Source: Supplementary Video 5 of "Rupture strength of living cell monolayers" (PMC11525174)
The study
The authors grow sheets of MDCK (dog kidney) epithelial cells, one cell thick, between two test rods and digest away the collagen beneath, so that the sheet hangs free and cell-cell junctions carry all the force. They then stretch the sheets or change their contractility with drugs, while measuring tension and filming.

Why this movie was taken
It is a drug control. Calyculin (20 nM in the study) is a broad phosphatase inhibitor used to raise myosin contractility; blebbistatin (50 µM) is a specific myosin inhibitor. This wild-type monolayer was first kept in blebbistatin for 30 min (filmed separately as Video 4). Calyculin was added at time 0, with blebbistatin still present. The sheet is not stretched; its length is held constant. Single view at low magnification, described as bright-field, with no fluorescent marker; the monolayer spans the gap between the vertical rods at the centre. The printed clock runs from 0 to 5980 s, about 20 s per distinct frame. Scale bar 500 µm.

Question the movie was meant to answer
How do the shape and integrity of the monolayer behave over time in calyculin when myosin is inhibited beforehand?

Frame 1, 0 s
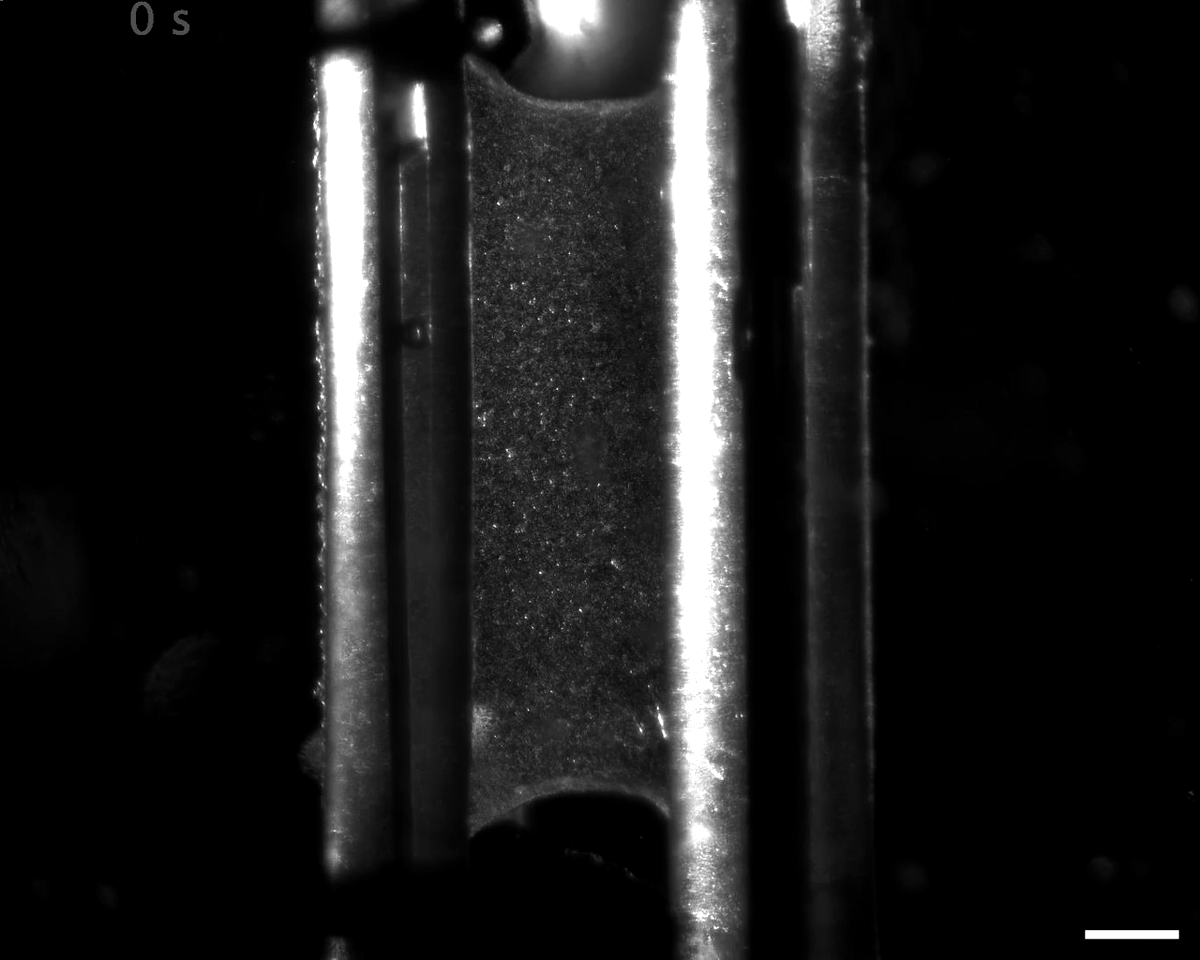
An MDCK monolayer hangs freely between two rods, a living sheet about 1.1 mm across the gap and 3.8 mm along the rods. With the collagen digested away, any tension must pass from cell to cell: E-cadherin junctions couple the actomyosin cortices, and desmosomes couple the keratin networks. Normally myosin II pulls on cortical actin and keeps such a sheet under tension, balanced by the rods and junctions. Calyculin blocks the phosphatases PP1 and PP2A, so myosin light chains stay phosphorylated and contractility rises. Blebbistatin acts downstream, holding the myosin motor in a state that binds actin weakly, so phosphorylation should yield little force. The test is therefore whether calyculin's effects on the sheet need myosin motor activity, or come from other phosphatase targets such as junctional proteins or keratins.

At time 0 the monolayer is intact: its finely speckled texture, from light scattered by cells, runs unbroken from rod to rod, with no holes or detachment. Individual junctions are not resolved. Both free edges bow inward, as expected for a sheet pulled between fixed supports. This is a myosin-inhibited baseline, but probably not one at rest: in the study's film of this sheet's blebbistatin pretreatment, both edges moved outward by about 35 µm and were still moving at just over 1 µm per minute when it ended. The sheet was losing tension before calyculin arrived, so further outward movement need not be calyculin's doing.

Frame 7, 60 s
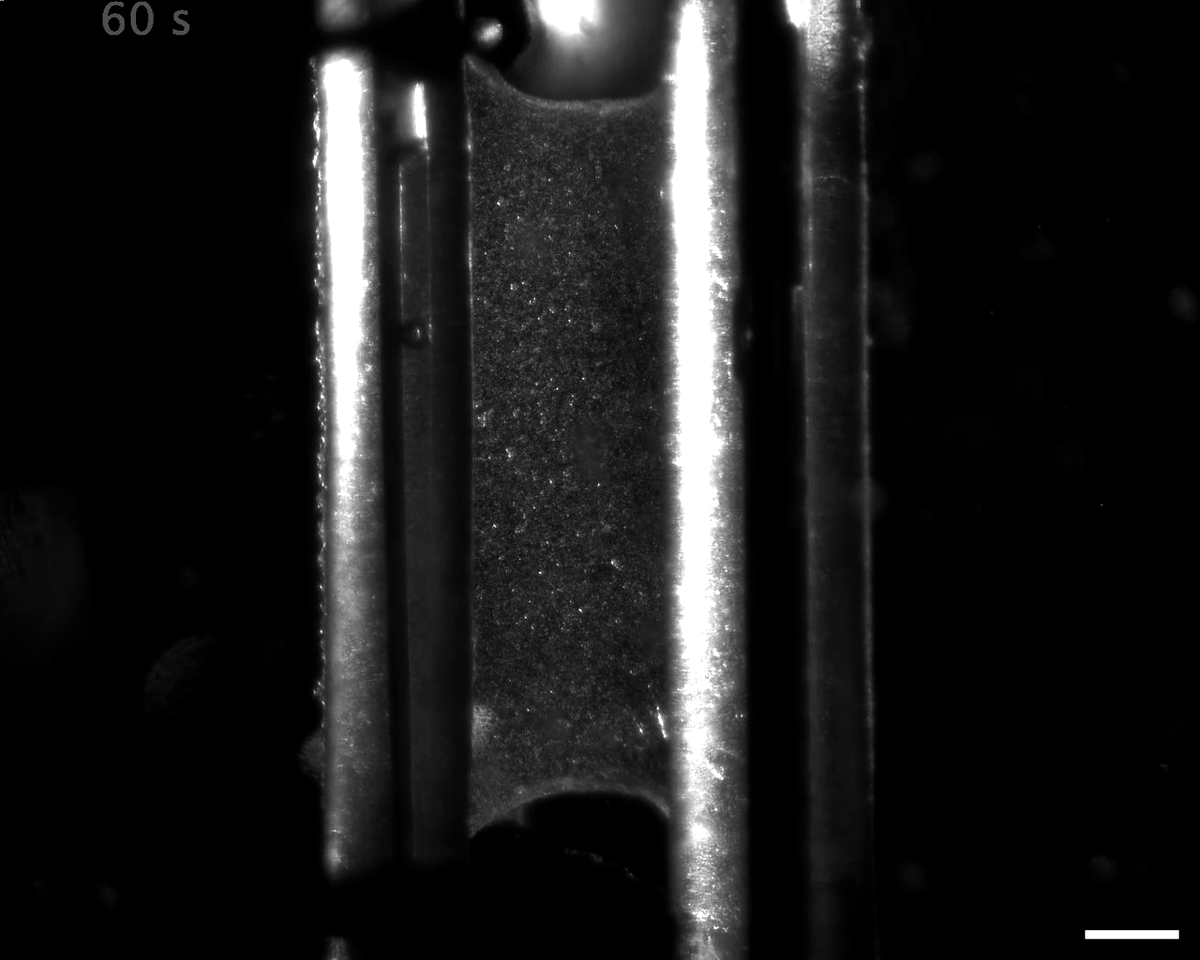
The monolayer does not contract in the first minute of calyculin; both free edges instead move outward by about 1 to 3 µm, far less than a cell width. Scattering spots on the cells shift the same way, by up to about 1 µm toward the nearer free edge, so the cells are lengthening very slightly along the rods. No gap opens within the sheet or along either rod.

The same outward movement was under way in blebbistatin alone, so it most simply continues that relaxation: with myosin held off, the cells spread into the space that tension had kept them from. It is too early to credit blebbistatin with protecting the sheet from calyculin. The drug must first enter the cells, and phosphorylation then builds up as kinases act unopposed. Because the rods fix the sheet's length, a small rise in tension could go unseen except at the unsupported free edges, and these move the wrong way for contraction.

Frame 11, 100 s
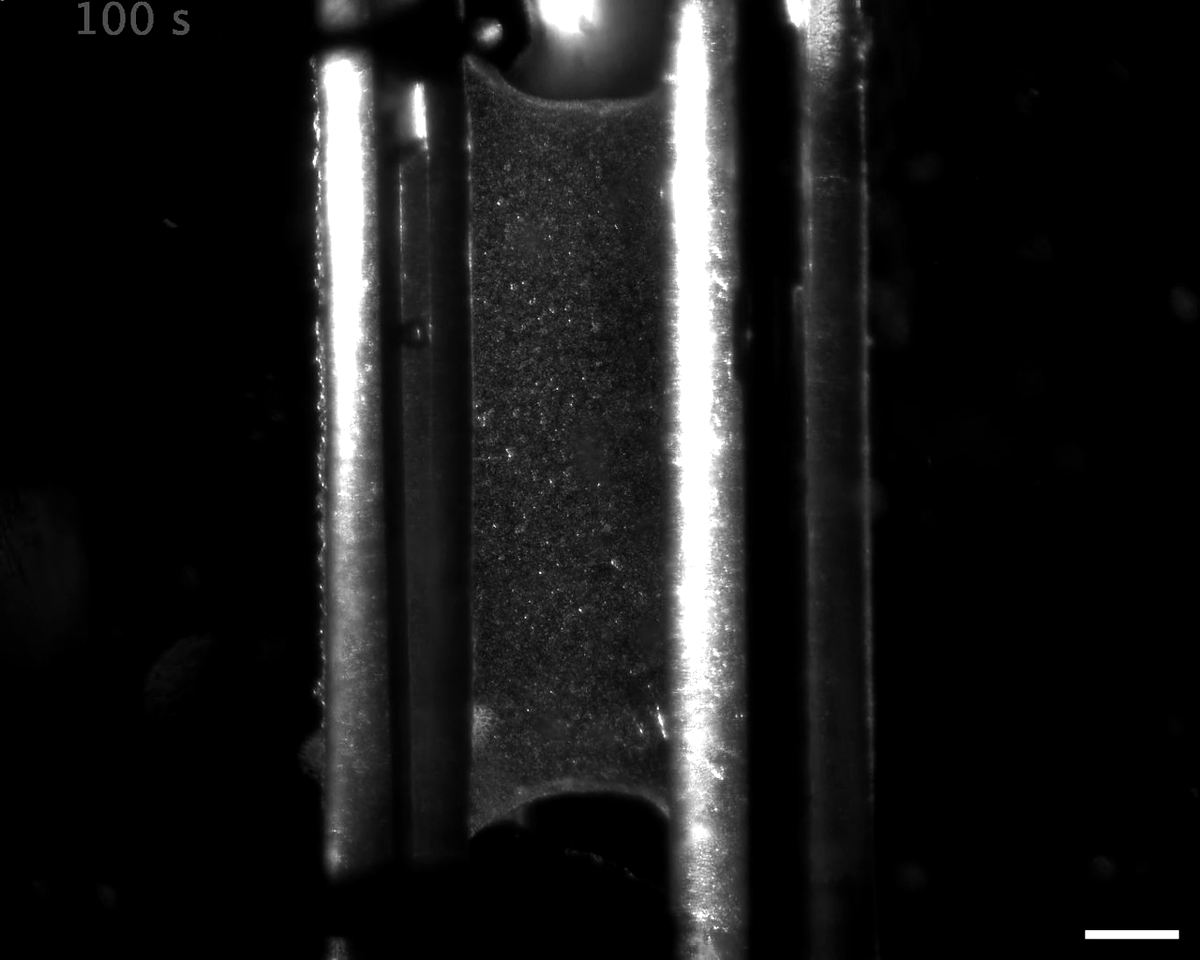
The monolayer still does not contract at 100 s of calyculin, and both free edges move outward by about another micrometre. Scattering spots toward each end of the sheet shift outward by just under 1 µm, those in the middle by less, so the cells are lengthening evenly along the rods by a few hundredths of a percent. The sheet remains continuous and attached along both rods.

Tension in the sheet is therefore probably still falling slowly rather than rising, at a pace like that seen late in the blebbistatin pretreatment. That fits myosin held inactive, but equally a drug that has not yet raised phosphorylation far enough. The smooth gradient of movement argues against local contraction balanced by stretching elsewhere, at least over distances of many cells; changes within single cells or at their junctions would be missed here.

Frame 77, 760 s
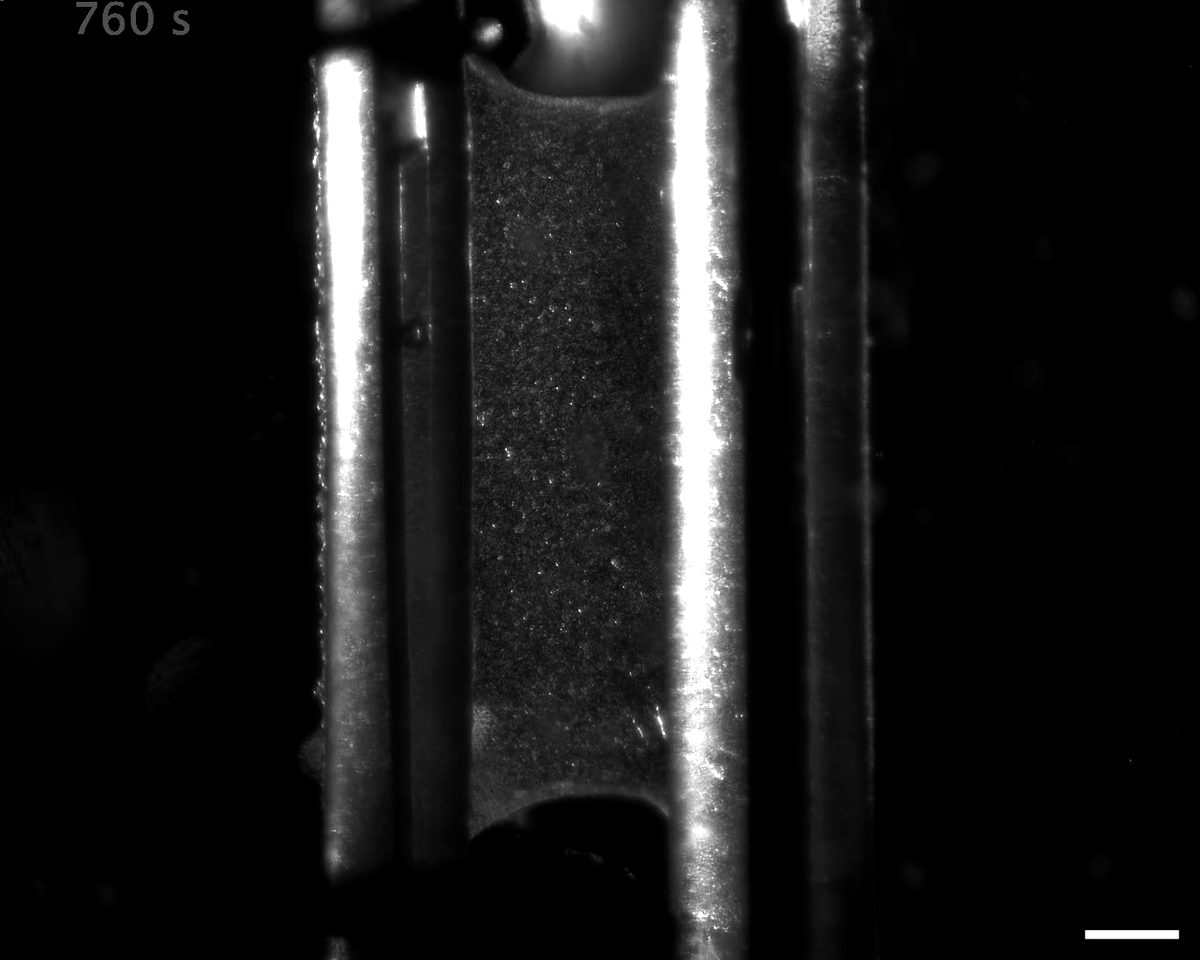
The monolayer relaxes outward rather than contracting over the first 13 minutes of calyculin. Since 100 s the two free edges have moved out by roughly 13 and 19 µm, one to two cell widths, and the scattering spots have spread apart along the rods by about 0.6%. Cells throughout the sheet share the lengthening, so this is bulk relaxation, not crawling at the margins. They stay joined to each other and to both rods. Near one free edge, a second oblique bright streak sharpens beside one already lying close to the rod, perhaps a fold in tissue that is going slack.

The movement continues what blebbistatin alone had started, so it is probably residual tension draining away while actin and junctions turn over. In the study's film of calyculin alone, one free edge had drawn in by about 25 to 30 µm in the first few minutes and only partly recovered by this time. The opposite direction here favours blocked myosin, but that is one sheet of a different shape, and its lasting contraction came much later. Any phosphorylation of junctional or keratin proteins has not yet caused visible separation.

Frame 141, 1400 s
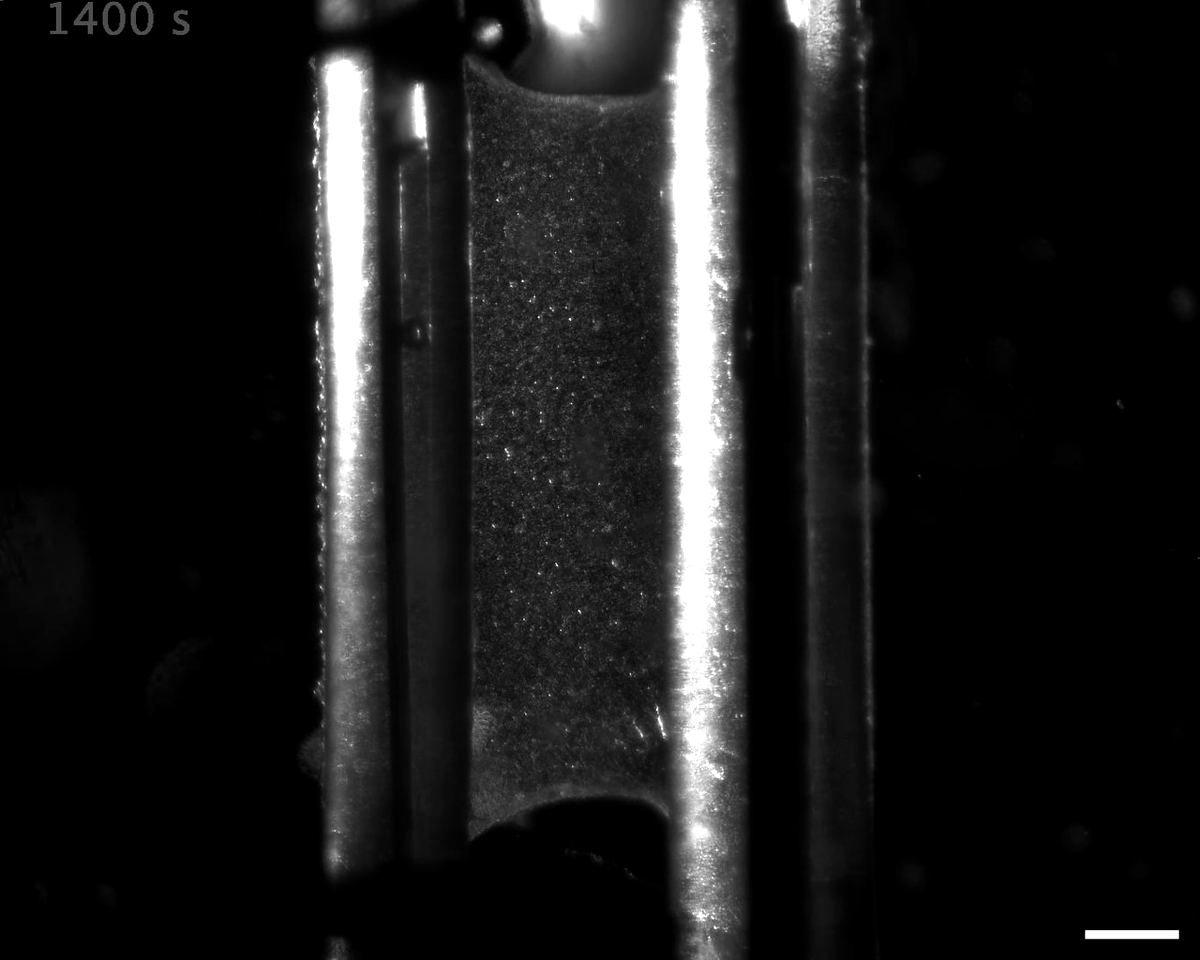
The monolayer keeps relaxing outward through 23 minutes of calyculin, with no sign of contraction or rupture. Since 760 s each free edge has moved out by a further 9 to 10 µm, about one cell width, at roughly 1 µm per minute. The scattering spots keep their neighbours but spread along the rods by another 0.4%, so cells throughout the sheet take part. No gap opens between cells or along the rods. With myosin inhibited, the cells are probably yielding as actin and junctions turn over, the opposite of what rising contractility would do. Near one free edge, the second oblique streak lengthens slightly, as a fold would if the tissue there were still going slack.

Persistent cohesion also shows that any phosphorylation of junctional or keratin proteins has not weakened adhesion enough to part the sheet. Low load could be hiding such weakening, because junctions that are barely pulled need little strength to hold.

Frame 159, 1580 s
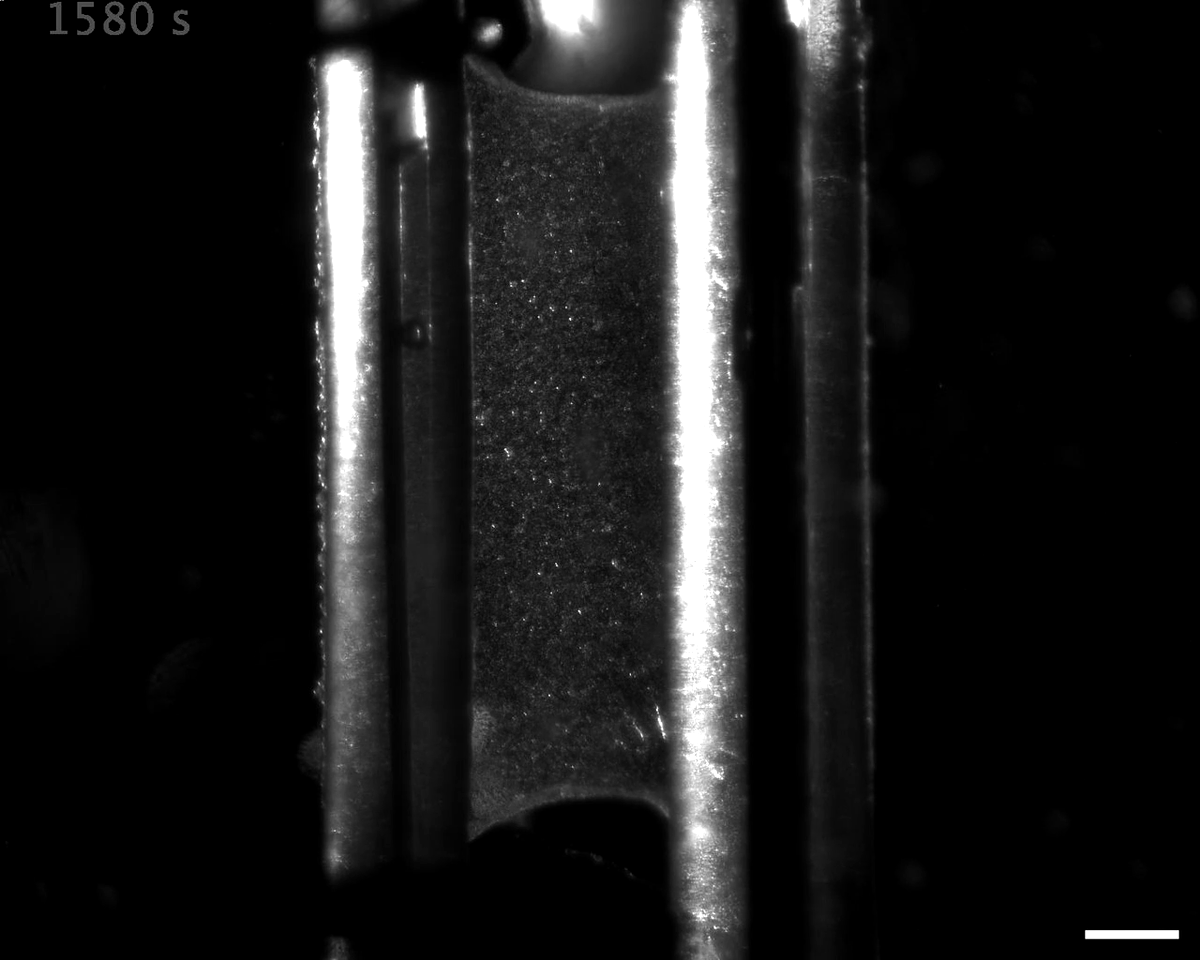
The monolayer neither contracts nor tears between 23 and 26 minutes of calyculin. It still relaxes: both free edges move outward by 1 to 2 µm, and the scattering spots spread along the rods by about 0.1%. This is a small fraction of a cell width, but both ends move apart while the rods stay put, so the cells are still yielding along the rods. They remain joined to each other and to both rods.

The short oblique streaks beside one rod, close to a free edge, stay in place. They may be small folds in a sheet under little tension, or simply scattering from the attachment margin. If they are folds, their persistence suggests that the cells are not generating enough pull to flatten them, as expected with myosin still inhibited.

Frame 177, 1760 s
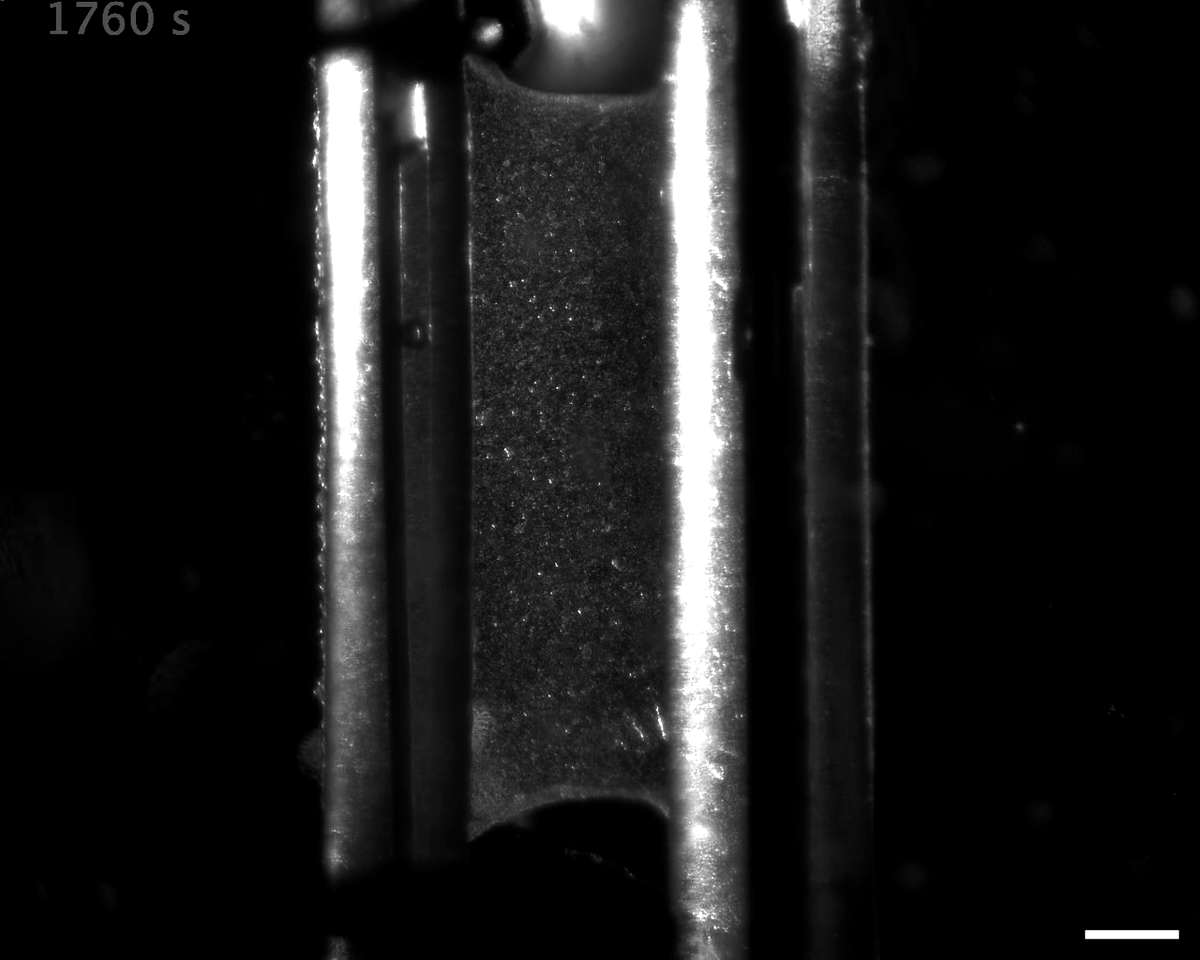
The monolayer goes on relaxing slowly at 29 minutes of calyculin. Across these three minutes both free edges move outward by about 3 µm, and the scattering spots keep their neighbours while spreading along the rods by a further 0.1%. No gap opens between cells or along either rod.

The cells therefore show neither delayed contraction nor the first small tears that might be expected if junctions were failing one by one. With myosin still inhibited, junctions probably carry little load, so this cohesion says more about the absence of force than about how strong the adhesions remain.

The streaks beside one rod also persist, unchanged. The nearest lies almost parallel to the rod and the others fan obliquely from it. If they are folds, the sheet is slack locally and not simply across the gap, so they say little about tension in the sheet as a whole.

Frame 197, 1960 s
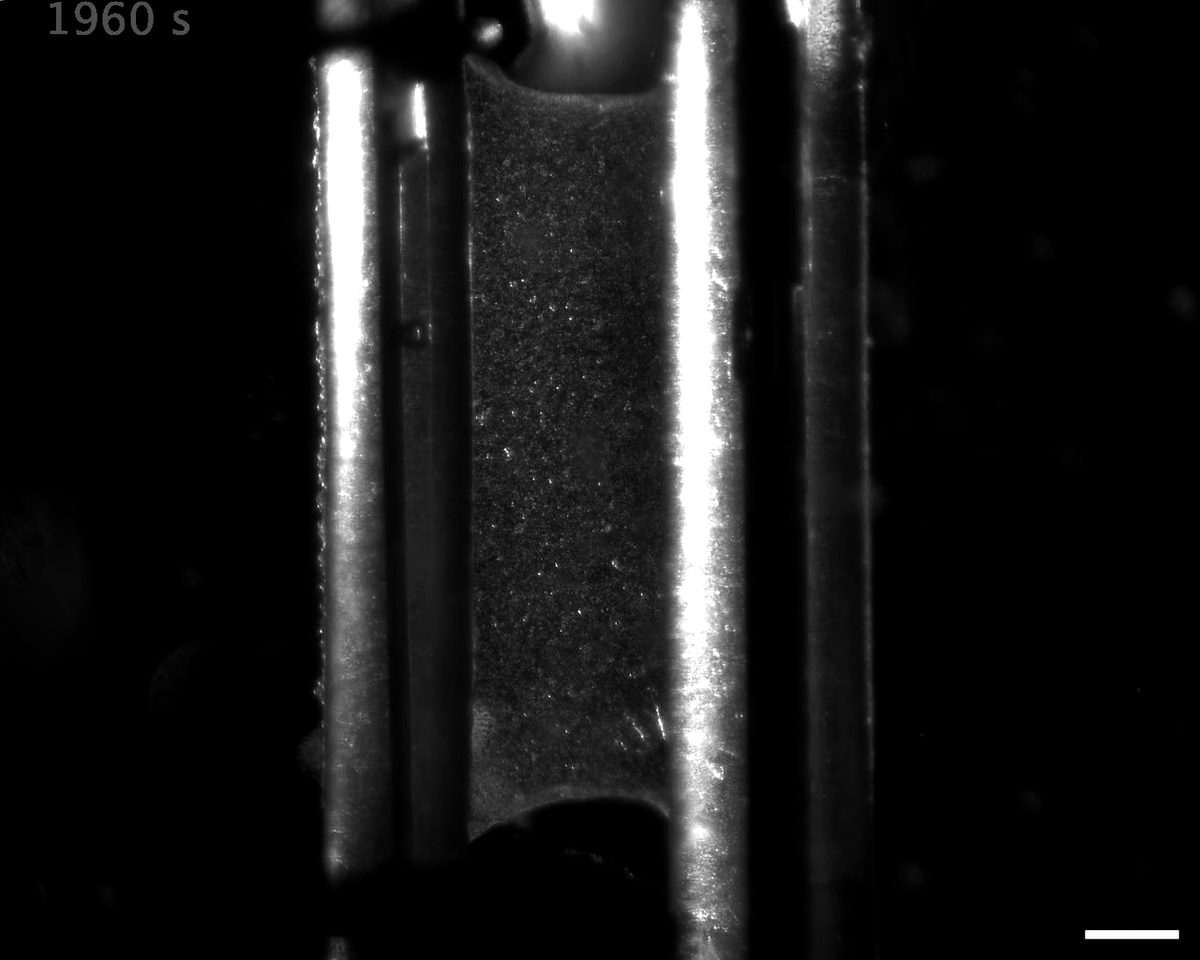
The monolayer neither contracts nor loses cohesion up to nearly 33 minutes of calyculin. Over these 200 s its free edges move outward by another 1 to 2 µm, the scattering spots spread along the rods by about 0.1%, and no gap opens between cells or along the rods.

The sheet has now spent about an hour in blebbistatin, including the pretreatment, and continued relaxation is what lasting myosin inhibition would give. Blebbistatin is converted by blue light, for example (PMC4886532); had enough been lost while myosin light chains stayed phosphorylated, the edges would probably have begun to pull inward. The timing limits this argument. In the study's film of calyculin alone, lasting inward bowing was not clear until about 55 minutes, so quiet at 33 minutes does not by itself show that blebbistatin is opposing the drug. Neither phosphorylation nor tension is measured here.

